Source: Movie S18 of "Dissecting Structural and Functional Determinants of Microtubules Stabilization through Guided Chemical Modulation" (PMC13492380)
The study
The authors make paclitaxel derivatives, measure how they change microtubule structure, and test how motor proteins and the neuronal protein Tau interact with the resulting microtubules.

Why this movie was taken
It belongs to a cell-free Tau binding series. Microtubules of purified porcine brain tubulin, without fluorescent label, are fixed to a coverslip in a flow chamber; here they were probably polymerised in the presence of paclitaxel (another stabilising drug cannot be excluded). Purified human Tau441-mCherry, probably 10 nM (40 nM in the paired movies), is injected just after the first acquired image. Single panel, TIRF microscopy: orange is Tau-mCherry; the microtubules themselves are not shown. One image every 7 s, clock 00:00:07 to 00:03:58. Scale bar 5 µm.

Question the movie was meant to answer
Does Tau bind these microtubules, how is its signal distributed, and how does it change over about 4 min?

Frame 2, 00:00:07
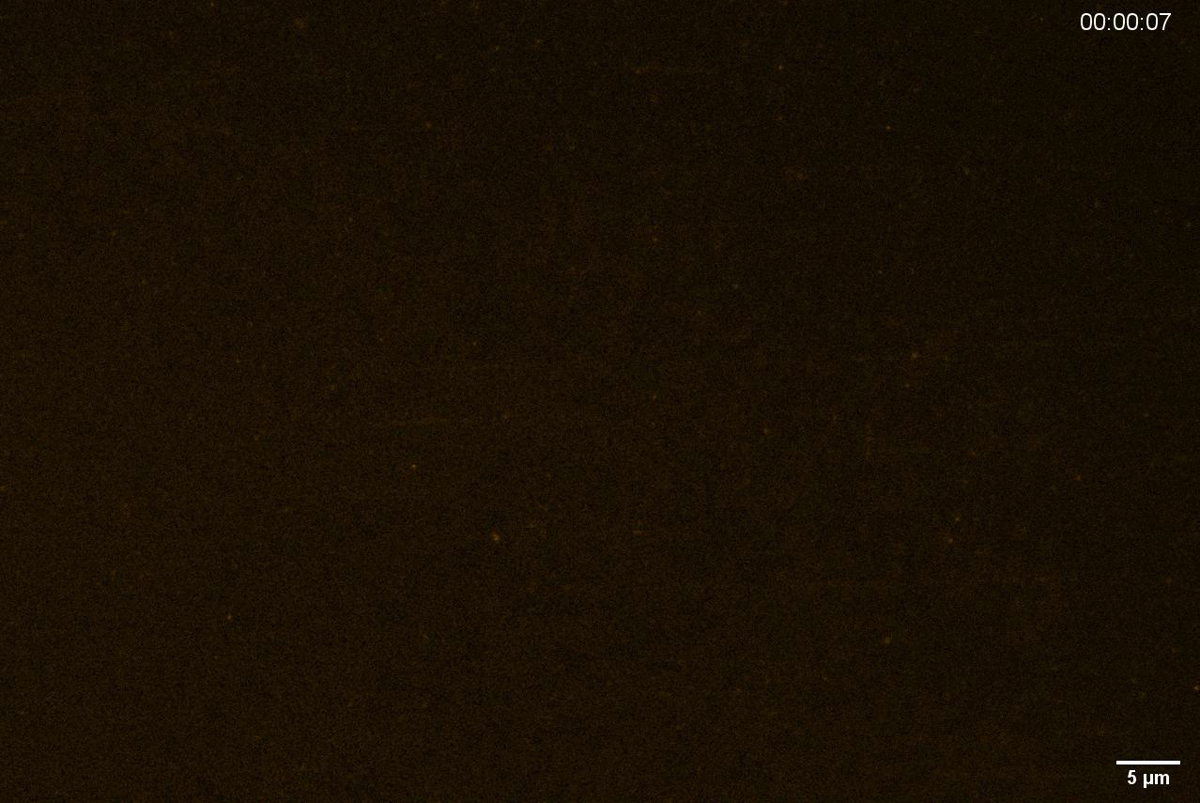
The system is a minimal, cell-free version of the axon's microtubule-Tau partnership. Unlabelled brain microtubules, probably paclitaxel-stabilised, lie fixed on glass, and Tau-mCherry will be their only binding partner. Tau441 is largely disordered. From other work, its four repeats and flanking regions bind along the outer protofilament surface, aided by attraction to tubulin's acidic tails. Paclitaxel sits in the luminal pocket of β-tubulin, so it should not simply block Tau but may act through the lattice, which it tends to lengthen. In other studies, Tau either diffuses as scattered molecules or gathers cooperatively into dense "envelopes" that locally compact the lattice [PMC13619133]. The movie therefore asks whether Tau coats these microtubules evenly or in patches, and how quickly.

Tau is only just arriving: the field is still nearly dark and no filament carries a clear coat, but the background has about doubled since the first image, as expected when fluorescent Tau enters the chamber. Because only Tau fluoresces, darkness says nothing about how many microtubules are present. Strong brightening reveals scattered puncta, perhaps the first Tau stuck to glass, and a few faint, roughly parallel streaks that were absent in the first image. These are probably microtubules with traces of Tau; they become convincing only if later binding fills the same tracks.

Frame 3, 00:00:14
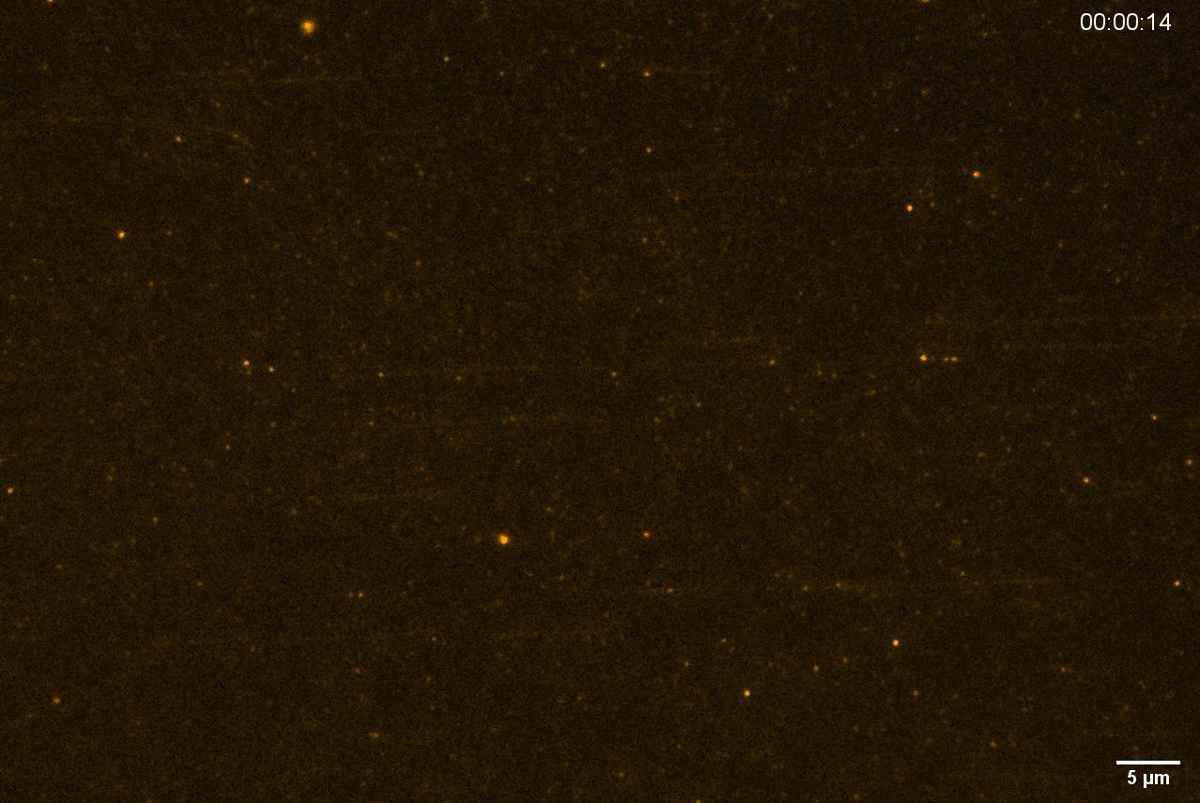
Tau-mCherry has reached the imaged surface and is starting to load onto the microtubules. Within one 7 s interval many new puncta appear, along with faint, roughly parallel lines, some more than 10 µm long. Several of these lines overlie streaks that were barely detectable before, which strengthens the earlier suspicion that those streaks were microtubules.

Tau signal along the lines is weak and thinly spread over long stretches, with no sharply bounded dense patch. This suits early, scattered binding across many lattice sites, though an envelope might still nucleate later. So soon after injection, loading is probably limited partly by how fast 10 nM Tau mixes in and diffuses to the surface, so faintness does not yet mean low affinity.

Most puncta lie off any visible line and are probably Tau stuck to glass, the brightest perhaps small aggregates. A few sit in a row, possibly on a microtubule whose remaining length is still too sparsely decorated to see.

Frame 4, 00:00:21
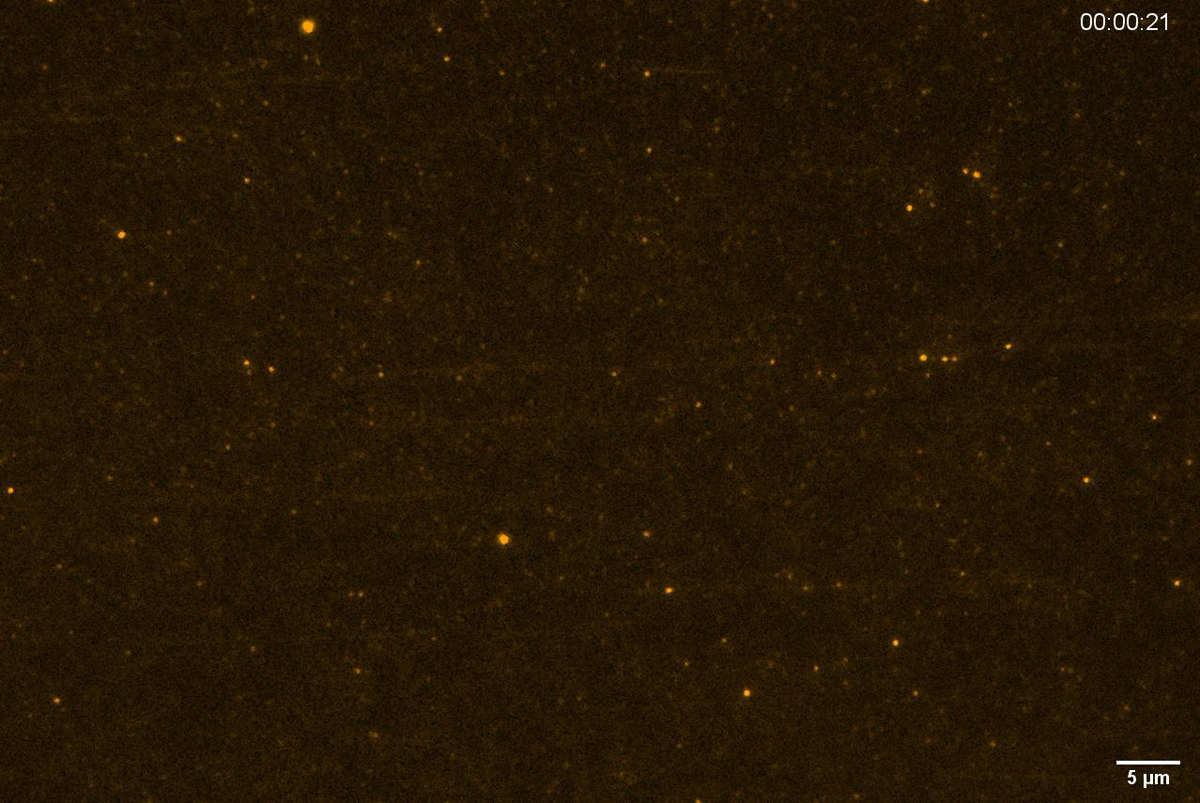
Tau-mCherry is gathering at a few points while the thin coat on the microtubules does not build up. Within 7 s the middle member of the row of three has brightened strongly, as has a spot on a line in the lower half. New bright spots have appeared just beyond the row and beside an existing punctum, making a close pair. They stay small, so no spreading can yet be seen, and each could be a Tau cluster caught on glass or a dense seed on the lattice. Their position on or in line with the faint filaments makes lattice seeds the better guess for several.

The faint lines are no stronger than 7 s ago, and several short stretches have sunk almost into background, although the puncta stay in focus. The general background has not fallen, so a failing supply of Tau is an unlikely reason. Sparse Tau is probably binding and leaving quickly, close to balance at this concentration; in other studies, individual Tau molecules diffuse along microtubules and leave within seconds. With lines this faint, part of the change may be noise.

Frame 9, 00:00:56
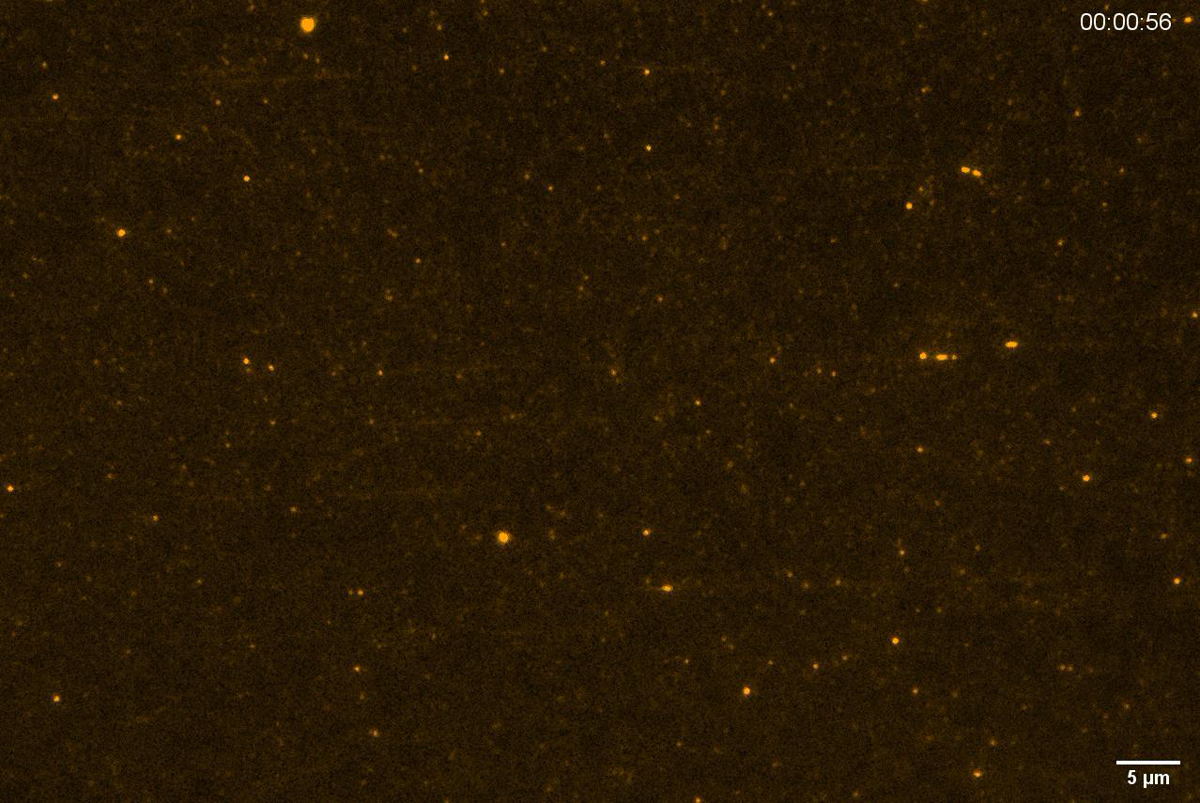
Tau-mCherry is now accumulating cooperatively at a few lattice sites instead of coating whole microtubules. Several puncta have stretched parallel to the faint filament lines: the middle member of the row of three, the spot just beyond that row, and a spot on a line in the lower half. The spot beyond the row has grown from near the resolution limit to about 1 µm, with most of the change within the first 14 s and slower growth afterwards. It advances at one end only, away from the row, while its other end stays fixed. In the nearby pair, the dimmer member has brightened strongly, and a new spot has lit up near the lower edge from about 0:35.

Most other puncta stay round, as expected for Tau stuck to glass, so blur or drift cannot explain this selective elongation. The growing spots are probably early envelopes, where bound Tau helps more Tau bind next to it; local lattice defects or small Tau clusters could have seeded them. This favours lattice seeds over stuck Tau, at least for the row's middle member.

The long lines remain very faint, so Tau on most of the lattice is still sparse.

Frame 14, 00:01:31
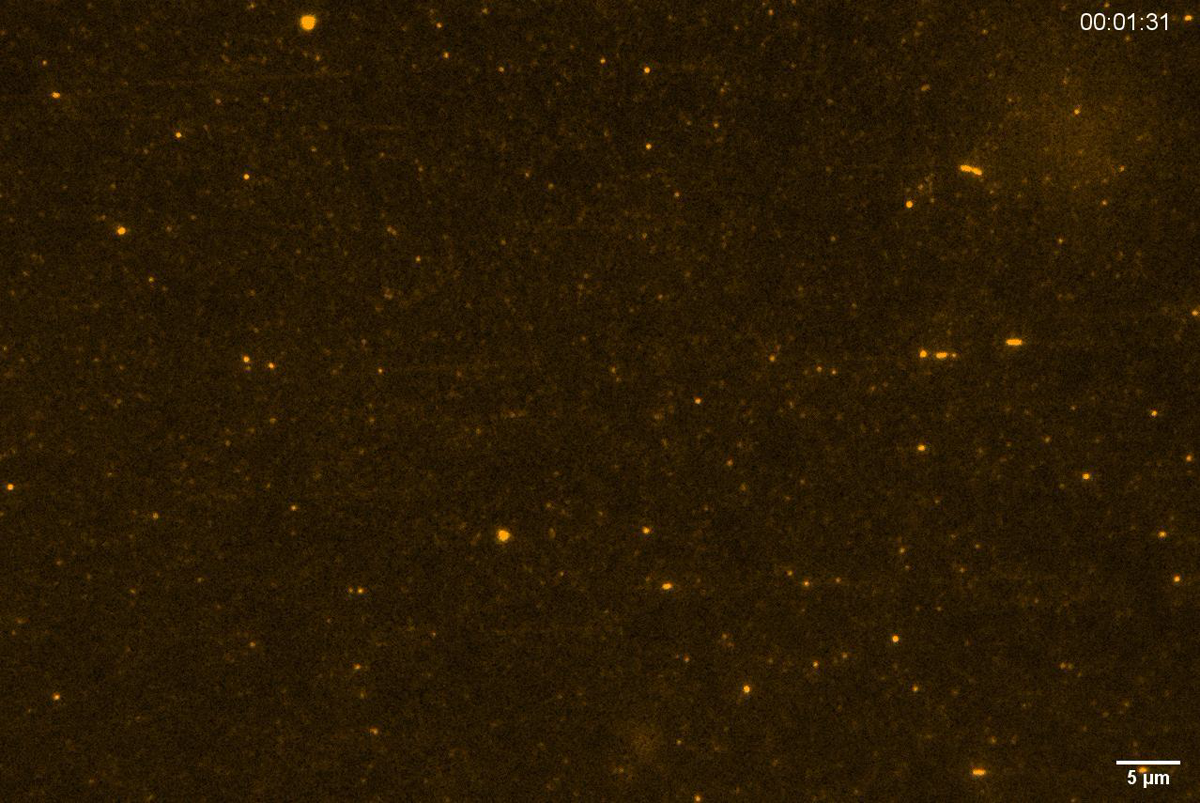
Tau-mCherry patches are spreading along the lattice at a few sites, which strengthens the envelope interpretation. In the nearby pair, Tau has filled the gap in the last 14 s or so, leaving one continuous rod about 1.7 µm long. This suggests that both patches sat on the same microtubule and met by adding Tau at their facing edges. The patch beyond the row has lengthened from about 1 to 1.3 µm, roughly one tubulin dimer's length per second, again at its far end only. Near the lower edge, the new spot has become a rod of about 1 µm, roughly doubling in length by adding Tau at both ends.

Growth is uneven: the row's middle member and the lower-half patch have hardly lengthened. Lattice state, defects or neighbouring obstacles might limit them, but blotting out by brightness near the resolution limit could hide small gains. Most of the lattice still carries only sparse Tau, as expected if binding is favoured beside Tau already bound. The diffuse glow entering at upper right is probably out-of-focus material, not microtubule binding.

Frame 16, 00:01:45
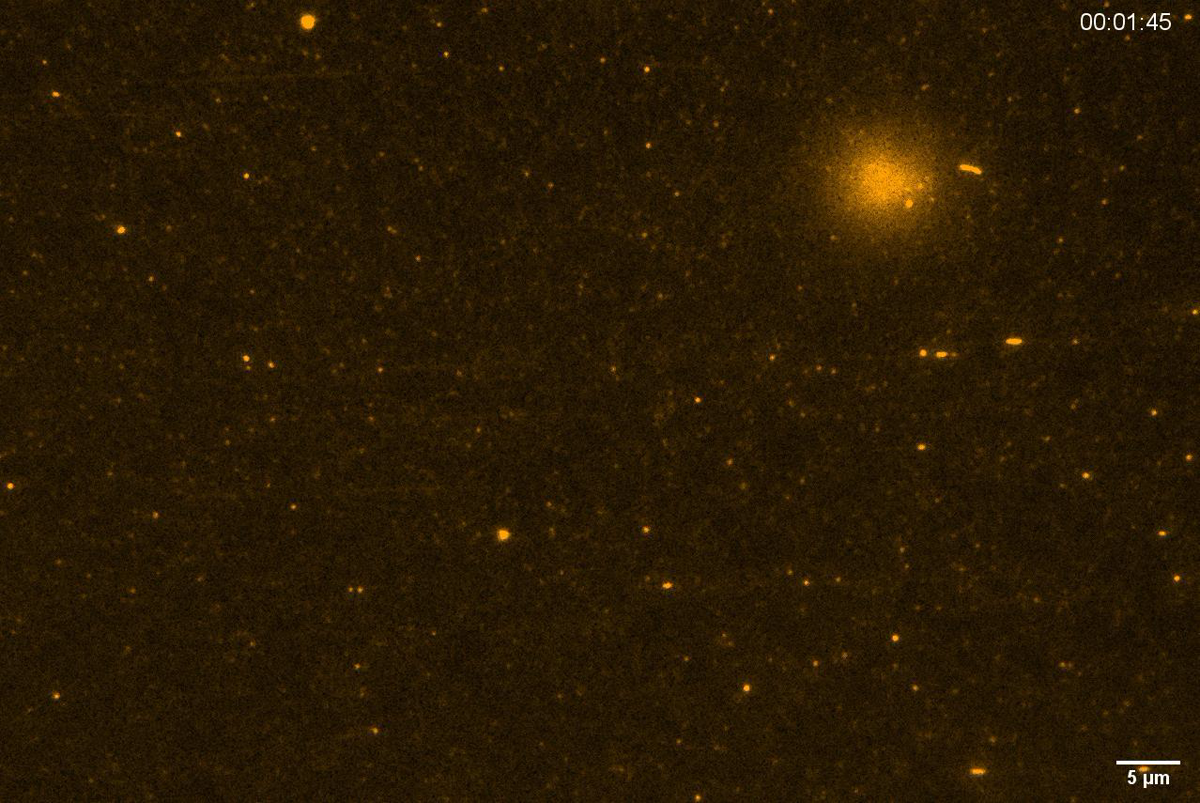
The Tau-mCherry patches hold their positions and spread little over these 14 s. The patch beyond the row stays near 1.3 µm, but at its earlier rate it would have gained only about 0.1 µm, too little to distinguish here from a real pause. The fused rod keeps its length while its central notch becomes less distinct, as if Tau were still filling the junction between the two former patches. That persistence suits a single continuous envelope.

A new faint spot lies about 5 µm beyond the longest single patch, in line with it. Tau may have landed on the same microtubule, but one frame cannot show whether it will stay or seed another envelope. Most of the lattice remains sparsely decorated.

The diffuse glow has travelled roughly 8 µm per interval and become brighter and more compact. This supports a fluorescent particle in solution, perhaps a Tau aggregate, drifting nearer the surface; its brightness is not lattice binding.

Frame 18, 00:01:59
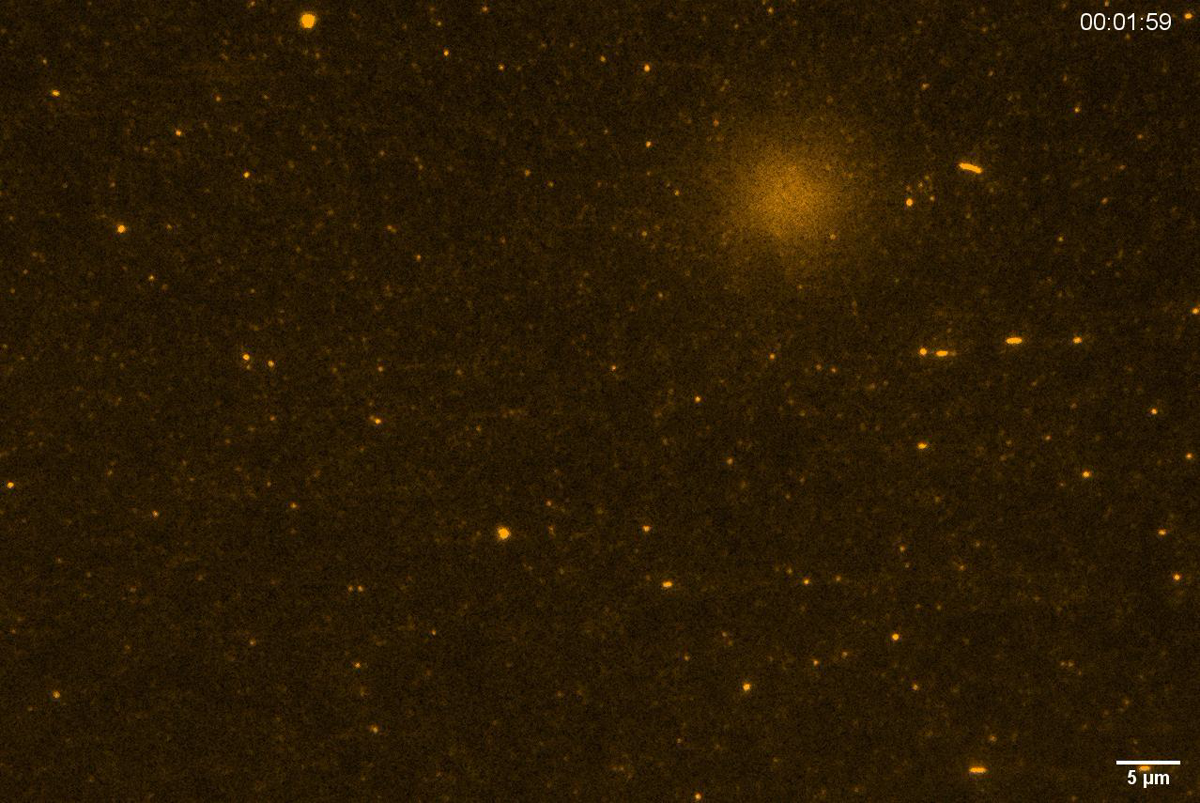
Tau-mCherry is now strengthening a new site on the lattice while most established patches barely spread. The faint spot about 5 µm beyond the longest single patch, and in line with it, has stayed put and brightened in both 7 s steps. Tau is therefore accumulating there rather than just passing through, probably as a second envelope seed on the same microtubule. It is still nearly round, so spreading is unproven, and a growing cluster on the glass remains possible.

The patch beyond the row stays near 1.3 µm and the fused rod near 1.7 µm, making a slowdown there more plausible, whereas the rod near the lower edge is still lengthening slightly. A round spot below the row now looks slightly elongated along the filament direction, possibly early spreading. In the left half, another spot has built up over the same two steps, dim at first and then bright, right beside a faint punctum that has been there since Tau arrived. Its stepwise gain suits Tau gathering at a seed better than a single landing cluster, but does not exclude one.

The diffuse glow barely moved, then jumped about 7 µm while dimming and broadening, as expected of a particle in solution moving away from the surface.

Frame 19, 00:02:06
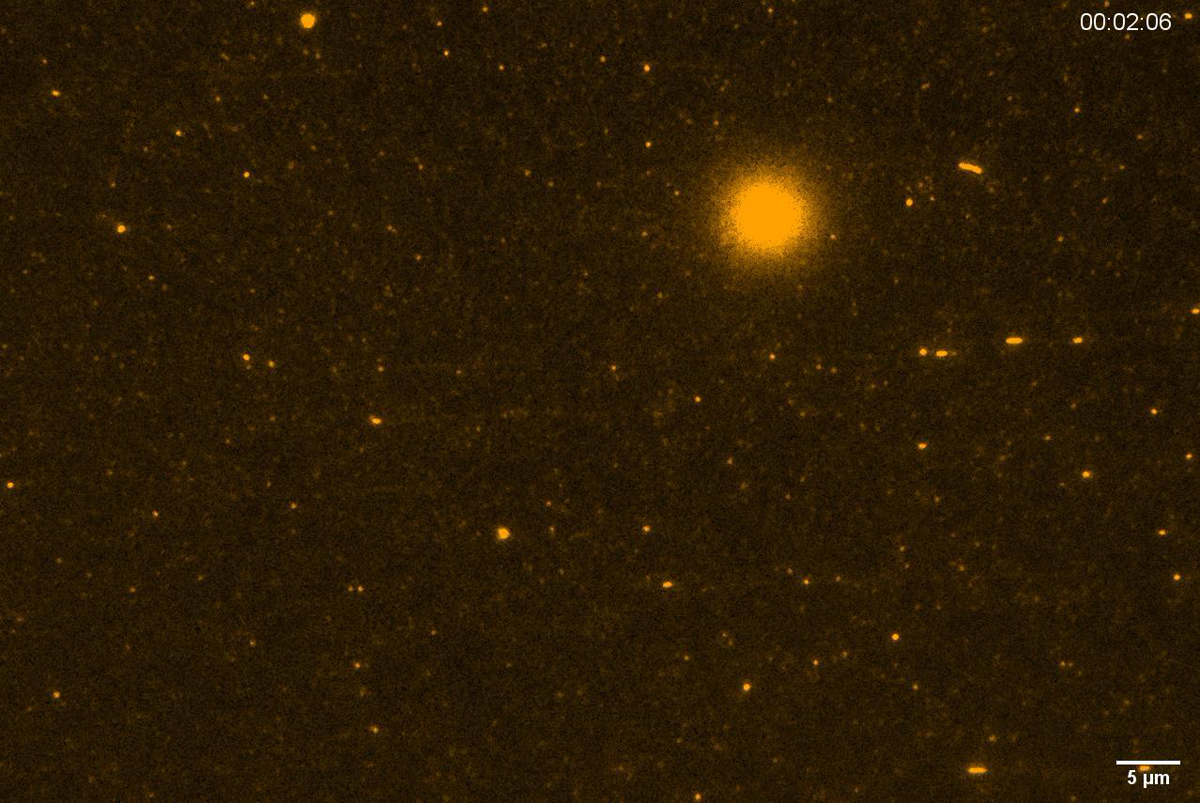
Tau-mCherry now seems to be starting to spread at its two youngest sites. The seed in line with the older patch beyond the row remains in place and looks slightly drawn out along the filament direction, which favours a second envelope on that microtubule over a cluster on the glass. The young left-half spot has extended over the faint punctum beside it, so the two now form one elongated body lying at the end of a faint line of sparse Tau. That makes lattice binding more likely than a chance landing on glass. Both changes are close to the resolution limit, so later frames must confirm them.

The older patch and the fused rod stay near 1.3 and 1.7 µm, but 7 s is too short to separate slow growth from a pause. The rod near the lower edge does keep growing and, at about 1.4 µm, is now at least as long as the older patch.

The drifting particle moved only about 2 µm and became much brighter and more compact, so it has come back toward the surface; my reading that it was leaving was premature.

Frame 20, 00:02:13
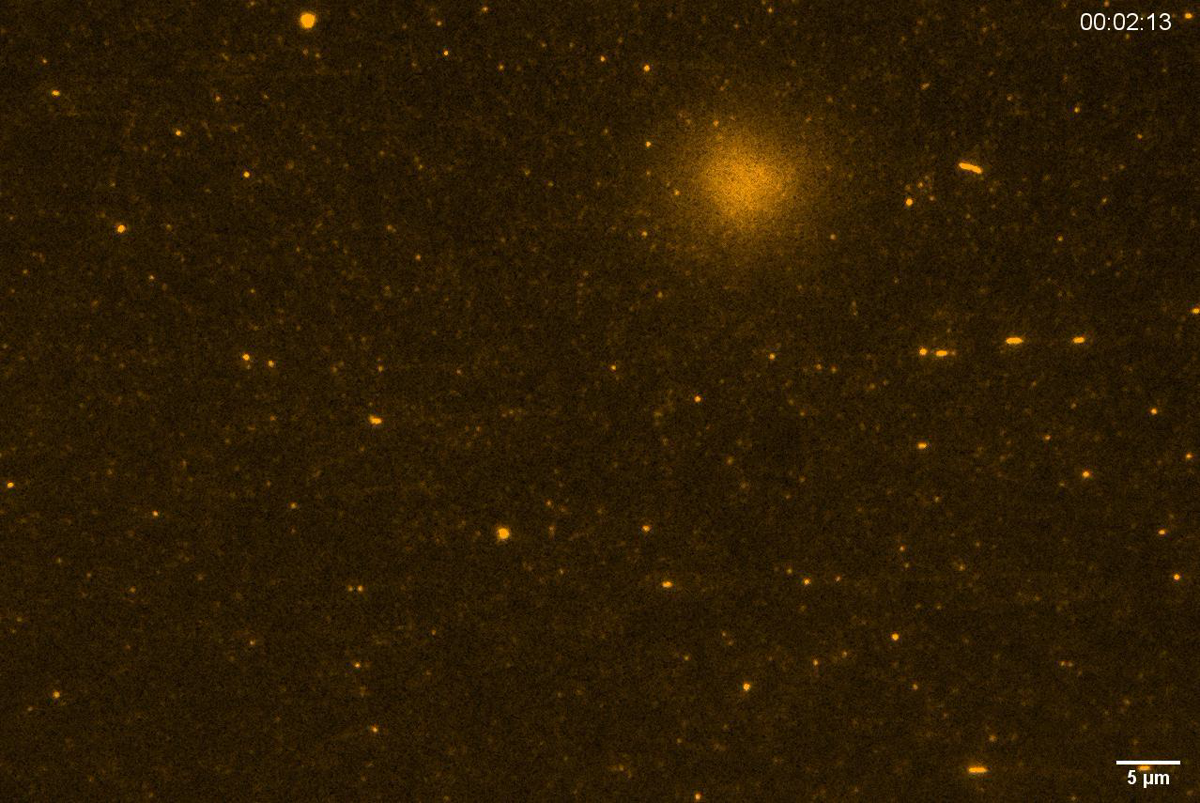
Tau-mCherry is holding at the two young sites, and the seed in line with the older patch now looks more clearly like a short rod, about 1 µm long. Its elongation has lasted into a second frame and runs along the filament, which strengthens the case for two separate envelopes on one microtubule with sparsely coated lattice between them. The left-half spot also persists as a slightly elongated body. The faint Tau line beside it is close to noise but has not measurably weakened, so a thin coat probably remains there next to the dense patch.

On the faint line carrying the lower-half patch, a dim spot about 11 µm away, present since Tau arrived, has brightened slightly, possibly another seed. The older patch and fused rod show no clear growth.

The drifting particle moved about 3 µm, dimmed and spread out, leaving no bright deposit behind. It has probably moved away from the surface again without sticking.

